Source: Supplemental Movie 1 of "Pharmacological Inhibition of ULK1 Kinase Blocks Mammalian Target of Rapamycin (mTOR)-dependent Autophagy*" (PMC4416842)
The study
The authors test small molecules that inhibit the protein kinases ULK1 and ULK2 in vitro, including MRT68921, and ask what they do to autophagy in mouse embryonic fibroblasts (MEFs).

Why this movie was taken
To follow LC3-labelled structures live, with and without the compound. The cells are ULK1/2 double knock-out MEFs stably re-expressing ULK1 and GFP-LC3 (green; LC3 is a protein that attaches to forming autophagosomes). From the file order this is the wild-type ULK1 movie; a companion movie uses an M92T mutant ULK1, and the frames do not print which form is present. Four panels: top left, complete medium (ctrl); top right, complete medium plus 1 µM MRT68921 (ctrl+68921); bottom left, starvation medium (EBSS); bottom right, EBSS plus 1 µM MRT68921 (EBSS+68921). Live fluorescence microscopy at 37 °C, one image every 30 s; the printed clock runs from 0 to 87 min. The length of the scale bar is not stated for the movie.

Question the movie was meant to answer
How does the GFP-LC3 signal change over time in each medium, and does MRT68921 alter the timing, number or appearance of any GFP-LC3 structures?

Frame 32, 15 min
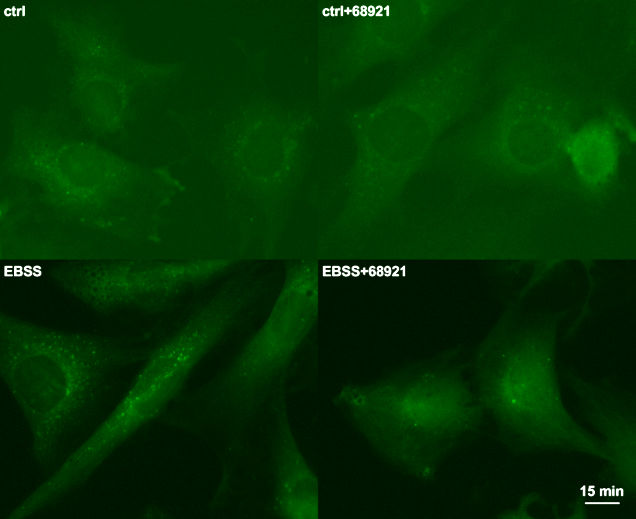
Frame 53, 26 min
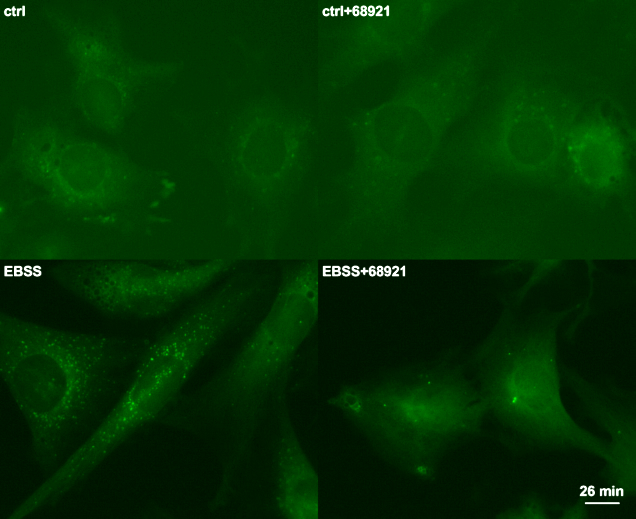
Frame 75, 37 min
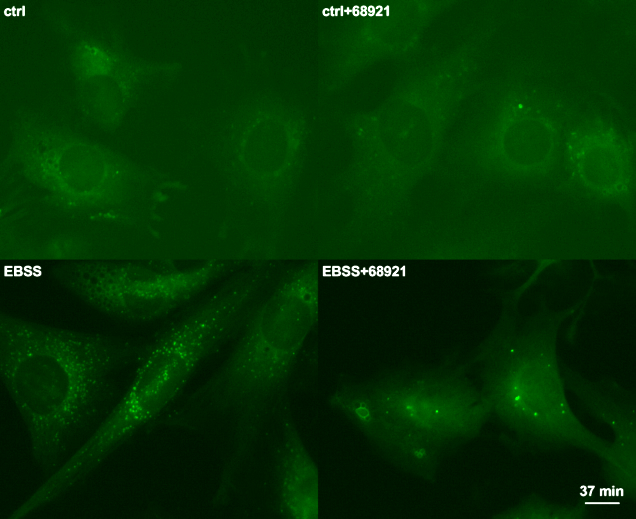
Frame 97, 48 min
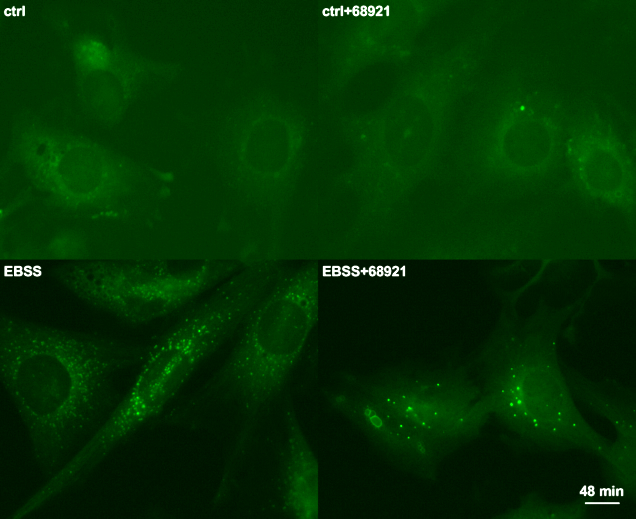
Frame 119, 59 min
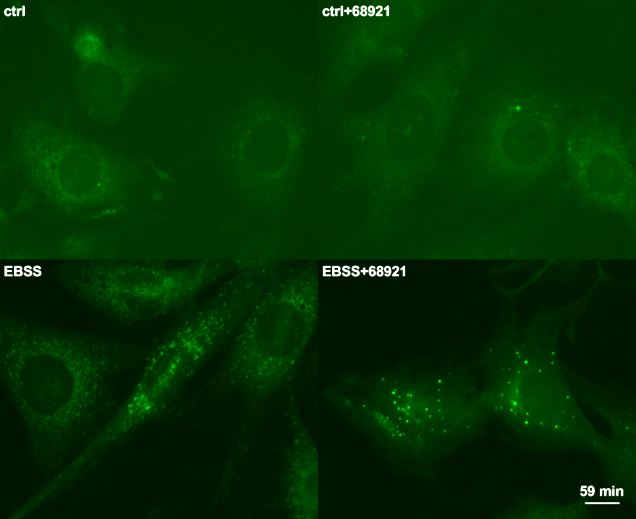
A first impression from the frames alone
Peripheral vacuoles acquire a bright GFP-LC3 rim while moving inward, then lose it slowly while the vacuoles remain. Seen: LC3-excluding vacuoles appear at the tip from about 10 min. One condenses into a compact ring, its rim is brightest near 42-45 min, and it moves inward beside a smaller neighbour. The rims fade by about 70 min with the pair still faintly visible. Known: LC3 can be conjugated to single endosomal membranes without the ULK complex. Inference: these may be macropinosomes undergoing LC3 conjugation and later removal while ULK1 is inhibited. That would mean some LC3 signal in this panel is not autophagosomal. Rim brightening overlaps the rise in puncta, so both may draw on the same lipidation machinery. Only one cell shows it clearly.

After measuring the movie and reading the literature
Edge vacuoles in one cell gain, lose LC3
In one starved, inhibitor-treated mouse cell, two groups of large vacuoles at the cell edge gained a bright coat of the autophagy protein LC3 at different times and then lost much of it; what the vacuoles are, and whether the drug matters, was not tested.

In one cell, the first reader's description holds. The tests that would identify the vacuoles or the mechanism (fluid tracer, lipidation-dead LC3, ATG16L1 mutants, electron microscopy) do not exist for this movie.

Seen. Dark, LC3-excluding vacuoles form at two corners of the left EBSS+68921 cell by 8-10 min. At the tip, small neighbours are bright while the large vacuole is still dark; from about 25 min the large one brightens all round, buckles, shrinks and moves inward. Its rim goes from 1.5 times cytosol at 21.5 min to 3.8 near 40 min and 1.55 at 71.5 min. The raw rim falls 37%; part of the ratio's fall is rising cytosol. At 32.5 min its rim (20th percentile 89) exceeds those of two touching neighbours (49 and 57), although one neighbour is intermediate by median (74). The second corner peaks earlier, near 26.5 min. Shrinkage contributes, and the rim measure was already above the cytosol null before brightening.

Inferred. LC3 conjugated directly to endocytic vacuoles, probably macropinosomes, fits best: peripheral birth, inward movement, shrinkage, and a continuous coat that starts when the cell has one to three puncta. A thin phagophore sheet cannot be excluded. The link to the puncta is timing only.

How far it extends. The cycle is in 1 of 2 fully visible EBSS+68921 cells, and in none of about 5 in the companion movie. The companion's untreated ctrl panel has a ring that brightens and persists, and the vacuolated ctrl cell in the main movie has modest late rims, including one detector hit. So neither drug nor starvation is shown to matter. Packed vacuoles in an EBSS cell have only weak walls.

Known. The passages read do not mention vacuoles, and Fig. 4A appears to show the neighbouring cell. GFP-LC3 on macropinosomes in fibroblasts, without the FIP200-binding domain of ATG16L1, is published (PMC5813257), and 1 uM MRT68921 does not stop LC3 coating of endocytic vacuoles in acinar cells (PMC7469629). What remains new is a staggered coat-and-partial-uncoat record in one fibroblast under the inhibitor. It is also a caution for this cell: its rings should not be counted as autophagosomes without a test. A dextran pulse in ATG16L1 WD40-mutant cells, with and without drug, would decide it.

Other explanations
1. Compressed cytosol between vacuoles (about 0.07). For: packed vacuoles, brighter shared walls, pre-brightening rim/outside 1.44-1.62. Against: free walls are bright all round, touching neighbours are dimmer in the same frame, packed vacuoles in an EBSS cell have only weak walls, and the signal rises and falls.
2. Shrinkage concentrating a fixed coat (about 0.10 as main cause; a likely contributor). For: radius 6.25 to 4-5 px, roughly 2-fold in area. Against: rim minus cytosol rises about 5-fold (13 to 69 grey levels).
3. Autophagosomes or a thin phagophore sheet wrapping the vacuole, including lysophagy-like wrapping (about 0.11). For: ULK1- and ATG5-positive LC3 structures are this paper's main finding under drug, and puncta come close to the vacuole late. Against: smooth continuous rim with 1-3 puncta in the cell. Light microscopy cannot exclude it.
4. Focus drift (about 0.02): neighbours differ in the same frame, other structures stay sharp by eye.
Sub-type not separable here: LC3 conjugation prompted by membrane damage rather than ordinary macropinosome maturation.

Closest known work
Nearest: PMC5813257 (Fletcher 2018; opened in passages). Same: GFP-LC3 on macropinosomes in live MEFs, independent of the ATG16L1 FIP200-binding domain. Differs: PDGF and dextran, no ULK inhibitor, no gain-and-loss trace in the passages read.
PMC7469629 (acinar cells, 2019; opened in passages). Same: 1 uM MRT68921, LC3 coat on large endocytic vacuoles (12.4% coated v 14.5% vehicle), coat comes after a delay. Differs: CCK-induced vacuoles, no starvation.
PMC11361636 (review; opened in passages): V-ATPase-ATG16L1 conjugation bypasses the ULK complex.
Abstracts only: PMC11731705 (LC3 gained then lost on Mtb vacuoles), PMC10476172 and PMC13144738 (damage-induced LC3 conjugation). Florey 2011 was not opened; known only as cited in PMC5813257.
Left as new: a staggered coat-and-partial-uncoat record in 1 fibroblast under MRT68921 and starvation.

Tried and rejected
Drug specificity: rejected as unproven (1 cell; companion ctrl ring; about 5 companion EBSS+68921 cells without the cycle).
Hole detector: first version gave no output; the lighter one (every 6th frame) gave rim(15th pct)/outside >1.5 in 5 hole-frames in main EBSS+68921, of which 4 (frames 73, 91, 97, 109) are this vacuole and 1 (frame 133, x 512) is a perinuclear group in the other cell; 1 in main ctrl (frame 85, x 25 y 173, in the vacuolated cell, 1.55); 0 in the six other panels. It catches the known ring only near its brightest and could not sample the companion ctrl ring (excluded margin), so absence elsewhere rests partly on viewing.
Other vacuoles by eye: ctrl-cell vacuoles formed after a closing circular ruffle are mostly bare early, with modest rims near the nucleus later; many EBSS vacuoles have weak walls; one EBSS vacuole has a modest rim near puncta around frame 110; dark vacuoles at the edge of one ctrl+68921 cell have no clear rim.
Shared machinery between rims and puncta: not testable here.

